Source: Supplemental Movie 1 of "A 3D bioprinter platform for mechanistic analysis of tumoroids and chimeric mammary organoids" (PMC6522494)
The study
The authors use a low-cost 3D bioprinter to place small clusters of human breast cancer cells, alone or together with non-tumorigenic human mammary epithelial cells (MCF-12A), inside rat-tail collagen I gels, and study the tumoroids and mixed (chimeric) organoids that form.

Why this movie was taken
To follow live cancer cells in a chimeric structure. The cancer cells are MDA-MB-468, a basal-type line stably expressing copGFP (green). The MCF-12A cells carry RFP, but the supplied frames show only a green image, so MCF-12A cells are not separately marked in them; the paper does not say what the dimmer green areas are. Chimeras were generally printed from a 5:1 mix of MCF-12A to cancer cells, about 40 cells per deposit; the exact print layout here is not stated. Single panel, 337 frames. The printed clock runs from 2017-03-04 02:44 to 2017-03-06 10:44, about 56 h, or about 10 min per frame if evenly spaced. Culture age at the start and scale are not given.

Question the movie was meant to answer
How do the green MDA-MB-468 cells behave over time within a chimeric organoid made with MCF-12A cells?

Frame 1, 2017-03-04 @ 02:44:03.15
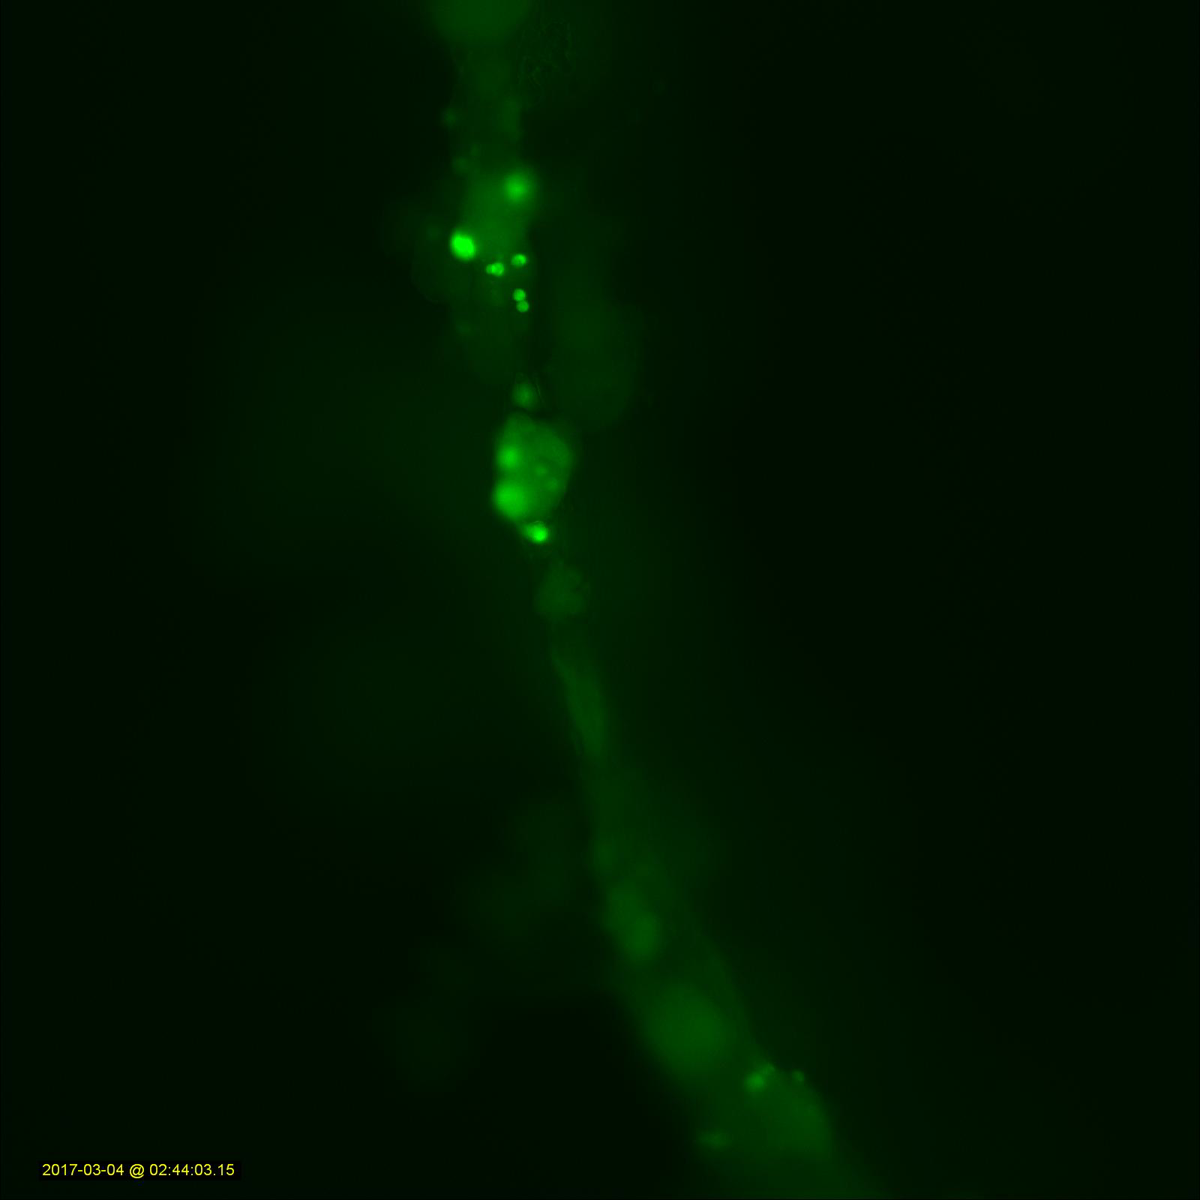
The system is a chimeric mammary structure in collagen I: non-tumorigenic MCF-12A epithelial cells mixed with MDA-MB-468, a basal-type cancer line that reports its presence through copGFP. In 3D collagen, mammary epithelial cells typically bind each other through cadherins and grip fibres through integrins, and they strain and align the matrix between neighbouring clusters. MCF-12A deposits printed in a line up to 500 µm apart fuse into duct-like cords that keep the printed axis (PMC6180647). The movie asks what cancer cells do inside such a tissue over about 56 h: stay put, divide, migrate, mix with their neighbours or die.

At the start, the tissue is already a long, narrow cord with wider and thinner stretches, so a printed row of deposits has probably fused before filming began. The strongest copGFP is patchy: one compact cluster sits in the cord with its brightest bodies along one side, and several small, rounded bright bodies lie farther along. The cluster is probably a group of MDA-MB-468 cells; the smallest bodies could be rounded cells or copGFP-containing fragments of dying ones. The dim cord, and faint lobes flanking it, remain ambiguous: they could be weakly expressing or out-of-focus cancer cells, or MCF-12A cells seen through autofluorescence or bleed-through. One frame cannot show whether any of these cells are moving.

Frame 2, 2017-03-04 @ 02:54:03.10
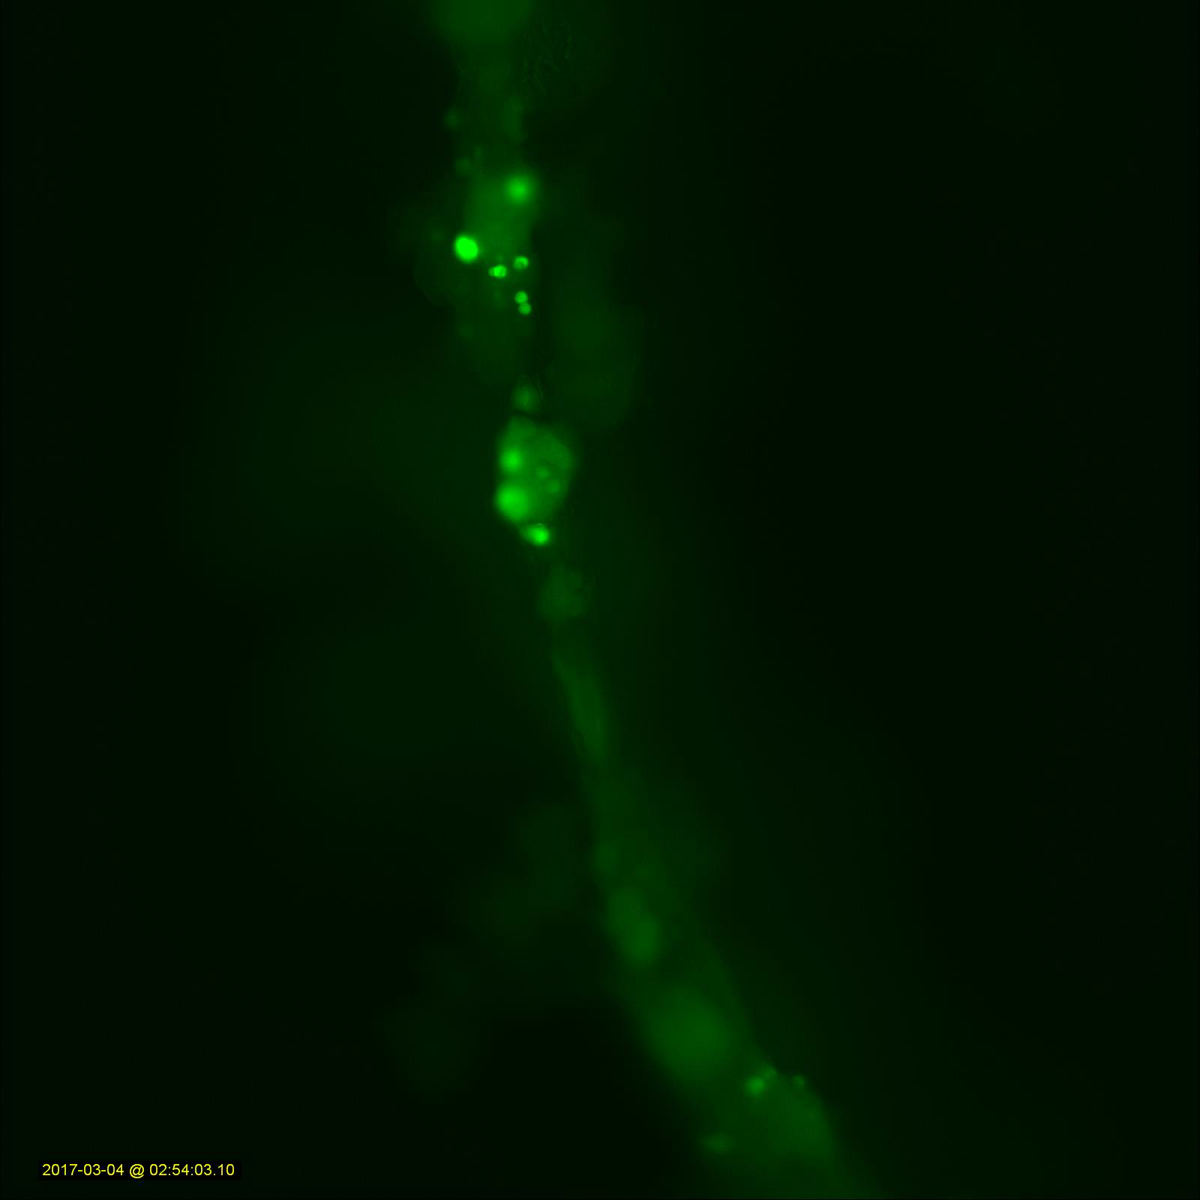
The chimeric cord holds its arrangement over these ten minutes. The compact, probable MDA-MB-468 cluster keeps its outline and its bright bodies along one side, and the small copGFP-bright bodies farther along keep their spacing, so no cell has visibly divided, moved past a neighbour or left the cord. The slight common shift of these structures could be drift or a small bulk movement of the tissue, and does not show active migration.

This stability is expected if the cells are held by adhesion to neighbours and collagen, since epithelial rearrangement in 3D gels usually takes hours. The smallest bodies look a little crisper, and one now appears ring-like, but a small focus change could explain that. Whether they are living cells or fragments remains open.

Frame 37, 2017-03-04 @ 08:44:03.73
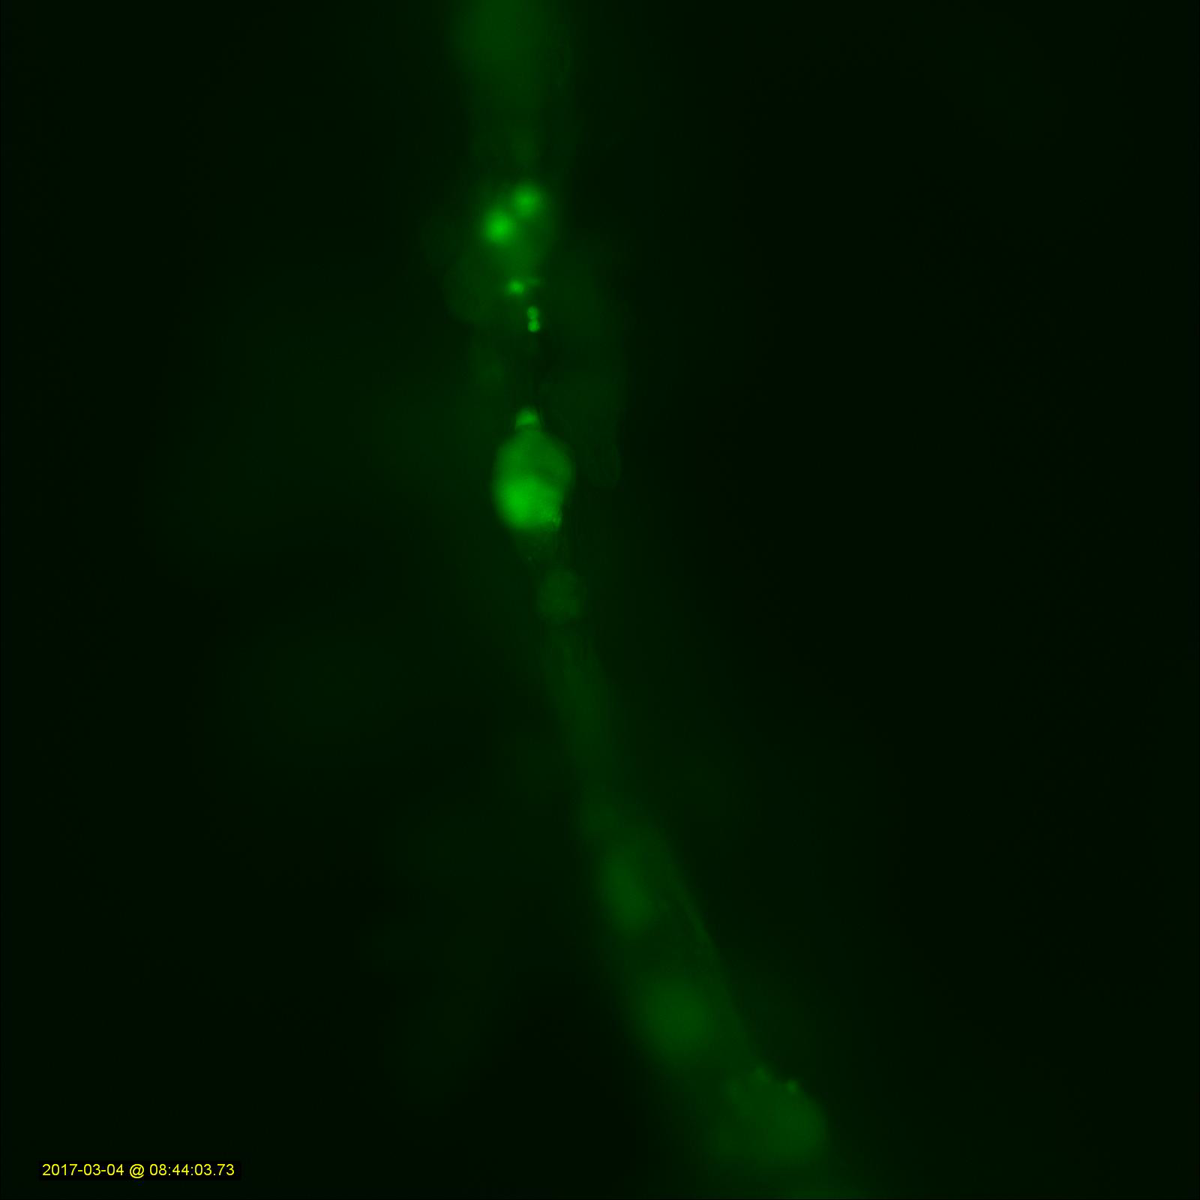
The copGFP-bright cells are rearranging within the cord over these six hours, with no clear sign of leaving it. The bright body on the cord's flank moves inward until it lies almost beside its neighbour, mostly in the second half of the interval. Because the gap between the two roughly halves, drift alone cannot explain it. The body could be crawling along neighbouring cells or being pulled in by tissue contraction.

The probable MDA-MB-468 cluster becomes smoother, and its separate bright bodies give way to a bright mass at one end. The small body near its other end comes into contact, bridging the former gap. Adhesion and cortical tension could compact the cluster this way, although defocus could also blur its boundaries. The cluster hardly moves along the cord.

At the mass end, a small bright body on the cluster's tip dims and recovers, breaks into granules by about 06:34, forms a brighter patch around 07:34 to 08:14 and is almost gone at 08:44. This fits a fragmenting cell or debris, with depth changes adding to the flicker; no death marker confirms it. Fewer of the tiny bodies in the row remain distinct. A faint lobe beside the cord meanwhile lengthens until its end lies next to the cluster, so the dim cells are moving too. No division is resolved.

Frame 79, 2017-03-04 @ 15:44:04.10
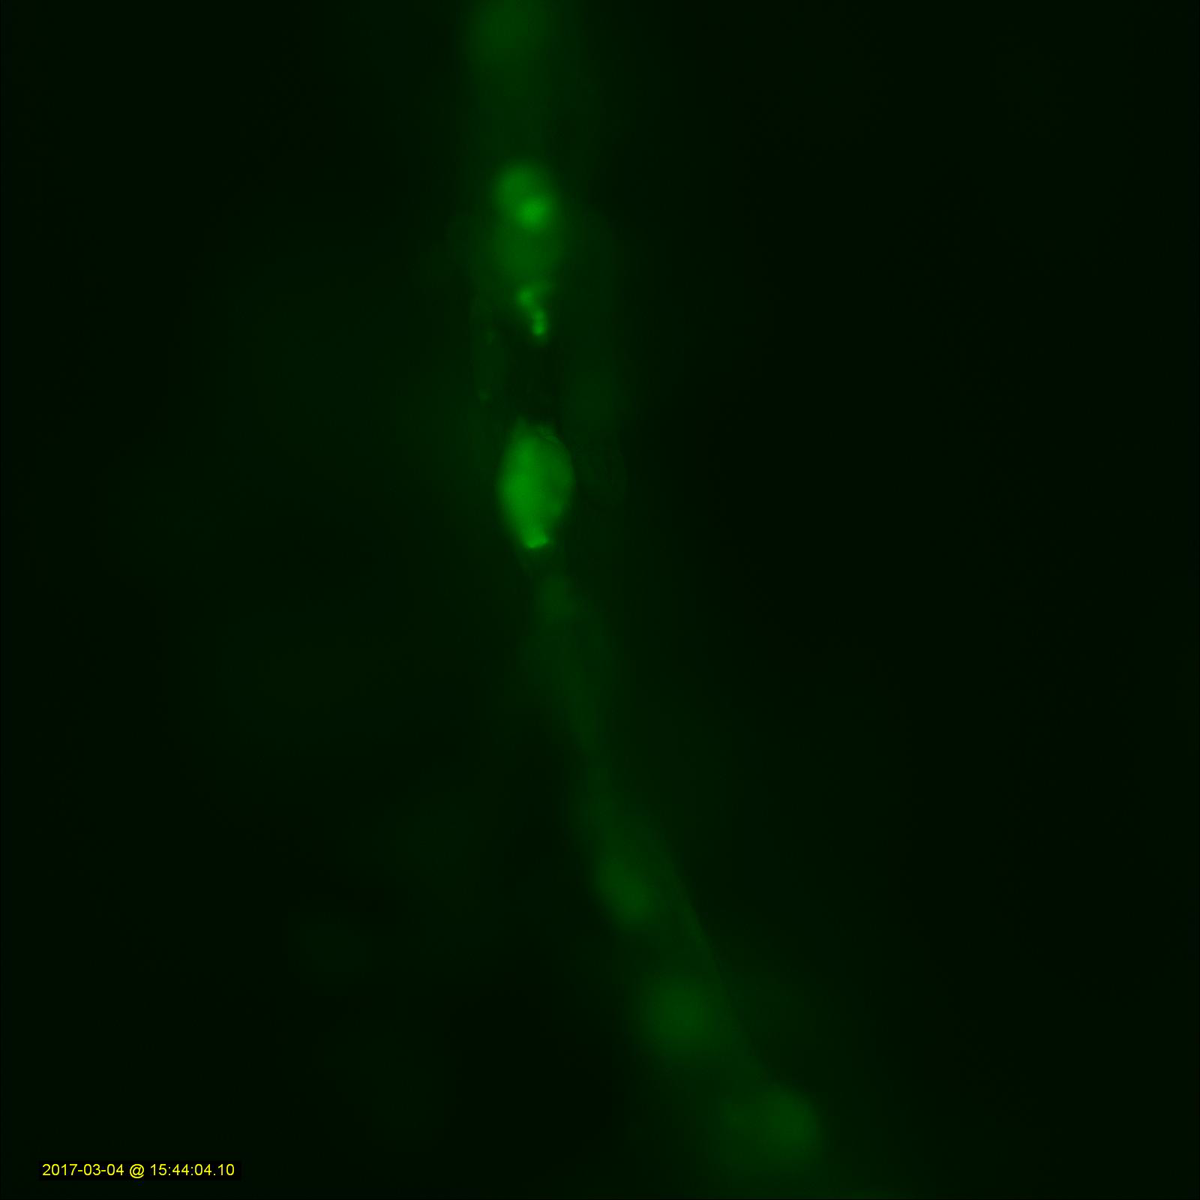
The copGFP-bright cells keep changing places locally while staying in the cord. The two neighbouring bodies close their gap within about an hour, then swing around each other until their order along the cord reverses. They end as one broader, dimmer mass with a single bright spot. Because their relative positions change, drift cannot explain this. They may be crawling over each other or turning with the tissue, as mammary acini are known to do, though overlap in depth could make them look merged.

The probable MDA-MB-468 cluster also remodels. The small body at its end moves off a faint cone, flattens onto one shoulder and, from about 13:44, dims to a wrinkled crescent that is still there at the end. From about 12:04 a bright edge appears on the same flank near the cluster's other end; it rounds up and slides to that tip by about 14:24. The cluster tapers along the cord while its end-weighted brightness evens out. Tension along the cord, cell rearrangement or turning could produce this. The earlier compact shape was therefore not a settled state.

The tiny bodies nearby persist and draw closer together, so they were not all cleared. No division or escape is resolved.

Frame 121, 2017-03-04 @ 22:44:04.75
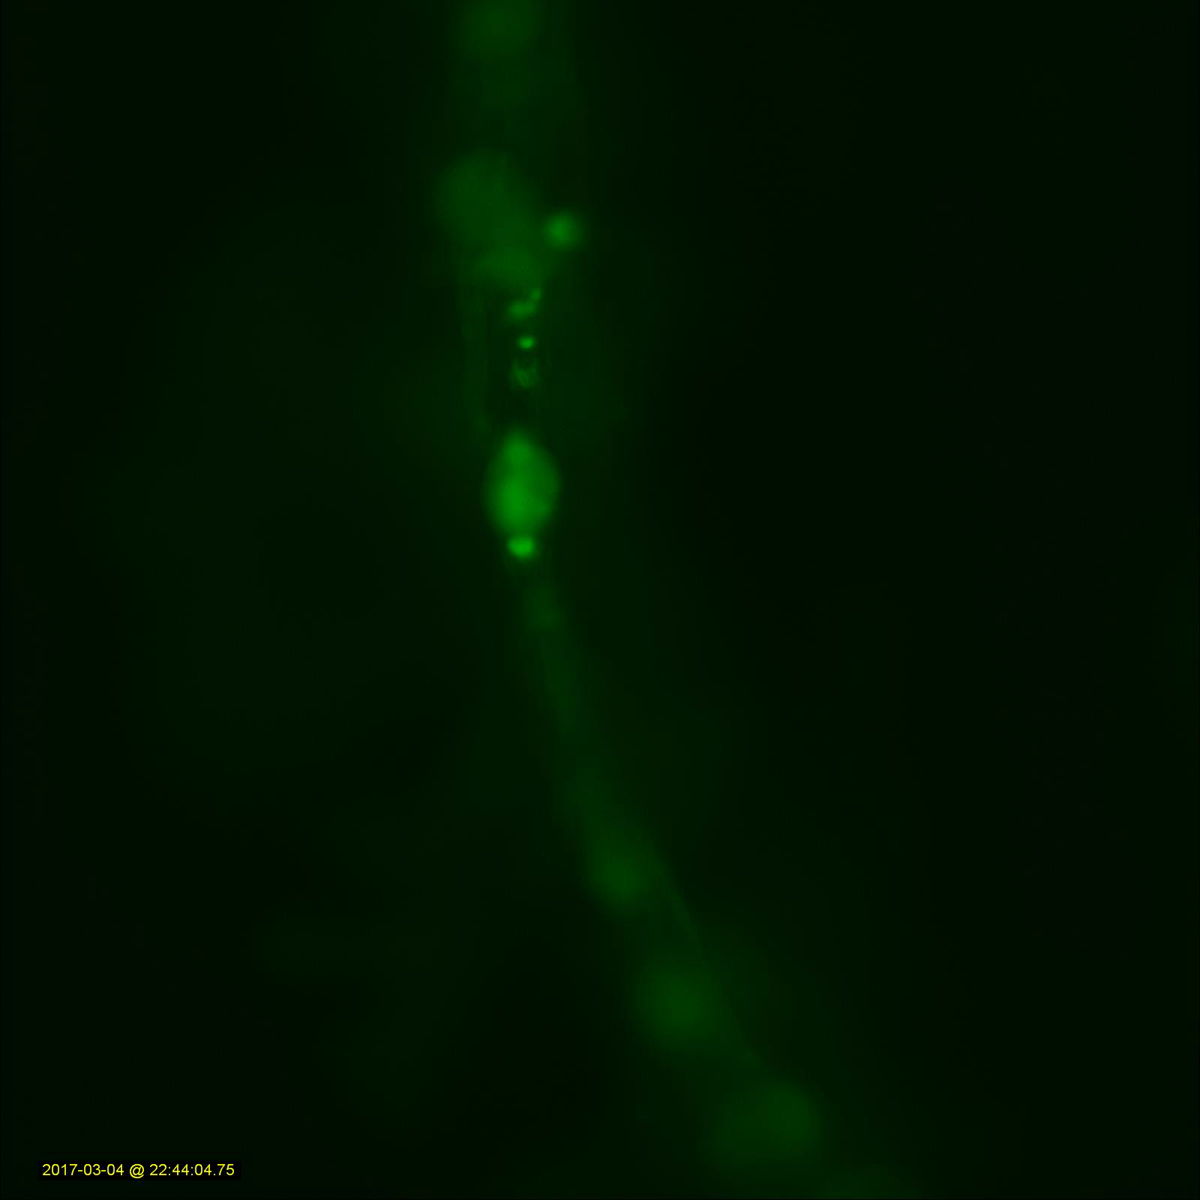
The copGFP-bright bodies are now separating as well as gathering. The faint crescent on the shoulder of the probable MDA-MB-468 cluster brightens from about 16:14, lifts off and stretches alongside it, then crosses roughly two thirds of the gap toward the row of tiny bodies. Most of this takes about three hours; it then slows, dims and turns granular. Its path relative to both neighbours rules out simple drift. It could be a small motile cell, or copGFP-containing debris carried by an unlabelled MCF-12A cell, since the dark gap need not be empty and a faint elongated cell lies along one side of it.

In the broad mass beyond the row, the bright spot moves steadily to the flank and ends as a round body at its edge, while the mass dims and spreads the other way. The earlier merging was therefore probably overlap or temporary contact. Cell sorting, tissue turning or extrusion could explain this, but invasion is not shown.

In the row, one of two touching tiny bodies is lost between 21:24 and 21:34 while its partner stays, which fits rupture or fusion of a fragment better than a shared change of focus. At the cluster's opposite tip, a bright bead rounds up behind a constriction, perhaps a cell or fragment being squeezed out. The cluster itself stays anchored.

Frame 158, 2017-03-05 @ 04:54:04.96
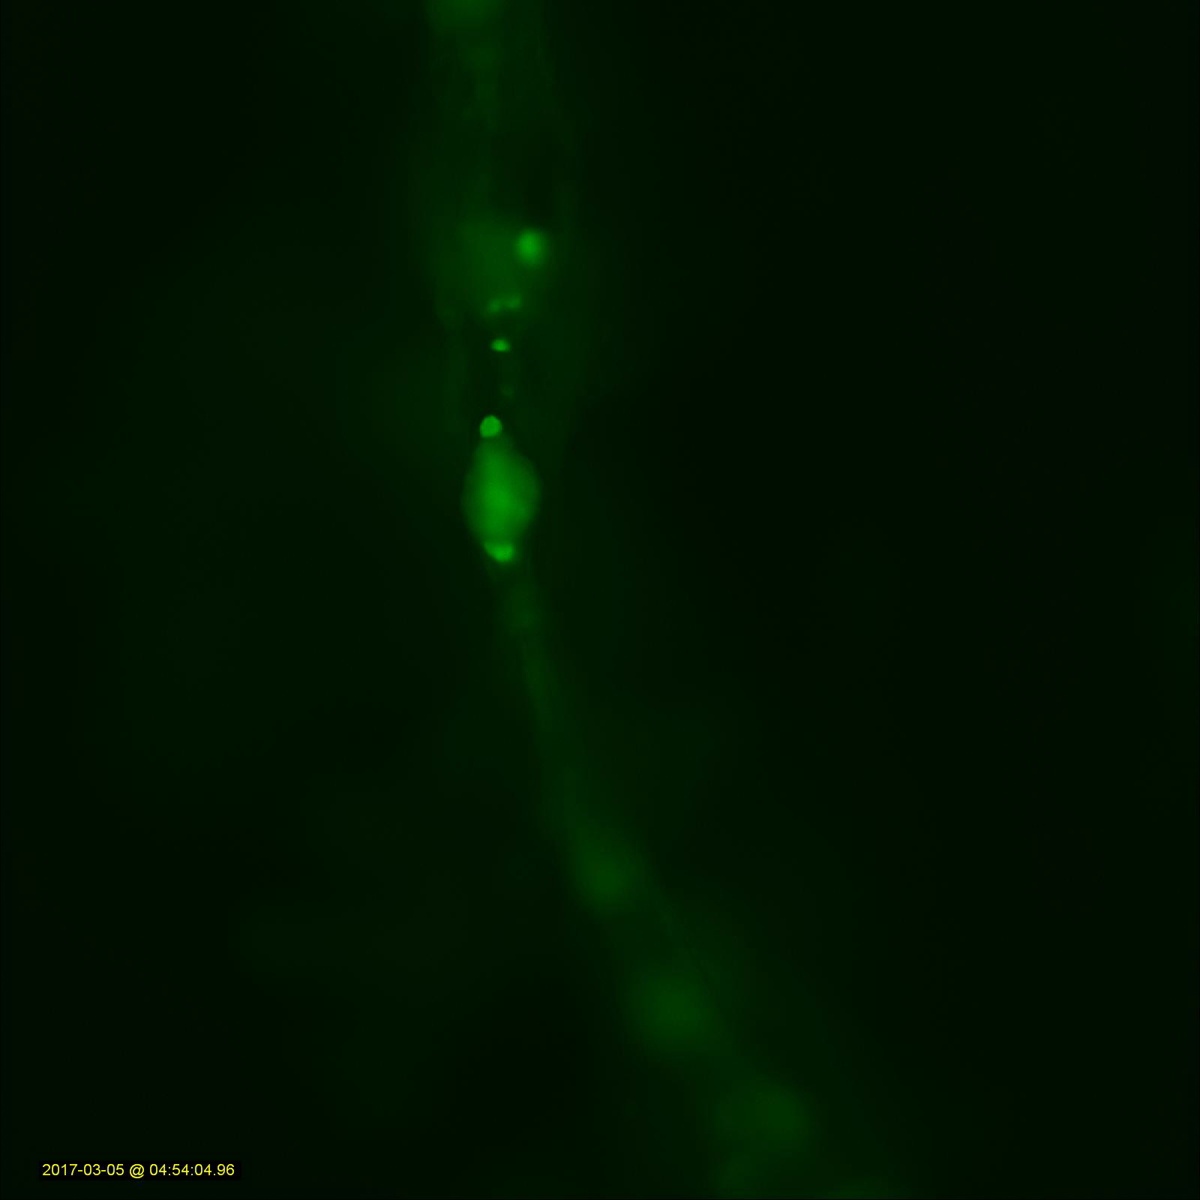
The small body that left the probable MDA-MB-468 cluster now turns back. For between two and three hours it sits in the gap as paired granules. One part then brightens and separates from a faint remnant, which stays behind, and travels to the cluster's tip, elongating on approach and ending rounded against it. The neighbouring tiny bodies barely shift relative to the cluster, so drift cannot explain this. Reversal and shape change favour a motile cell that shed a fragment, probably crawling along unlabelled cells or matrix, but debris carried by an MCF-12A cell remains possible. Contact is visible; re-adhesion is not proven.

Beyond the row, the broad mass loses its dim rounded lobe within about half an hour around midnight, while the bright body on its flank persists. So fast a loss beside a surviving neighbour is easier to explain by a cell rupturing and losing its copGFP than by slow movement, though a shift out of focus remains possible. The flank body's shift across the cord is largely shared by the whole tissue.

The bead at the cluster's opposite tip flattens into a cap and stays attached, weakening the earlier extrusion idea.

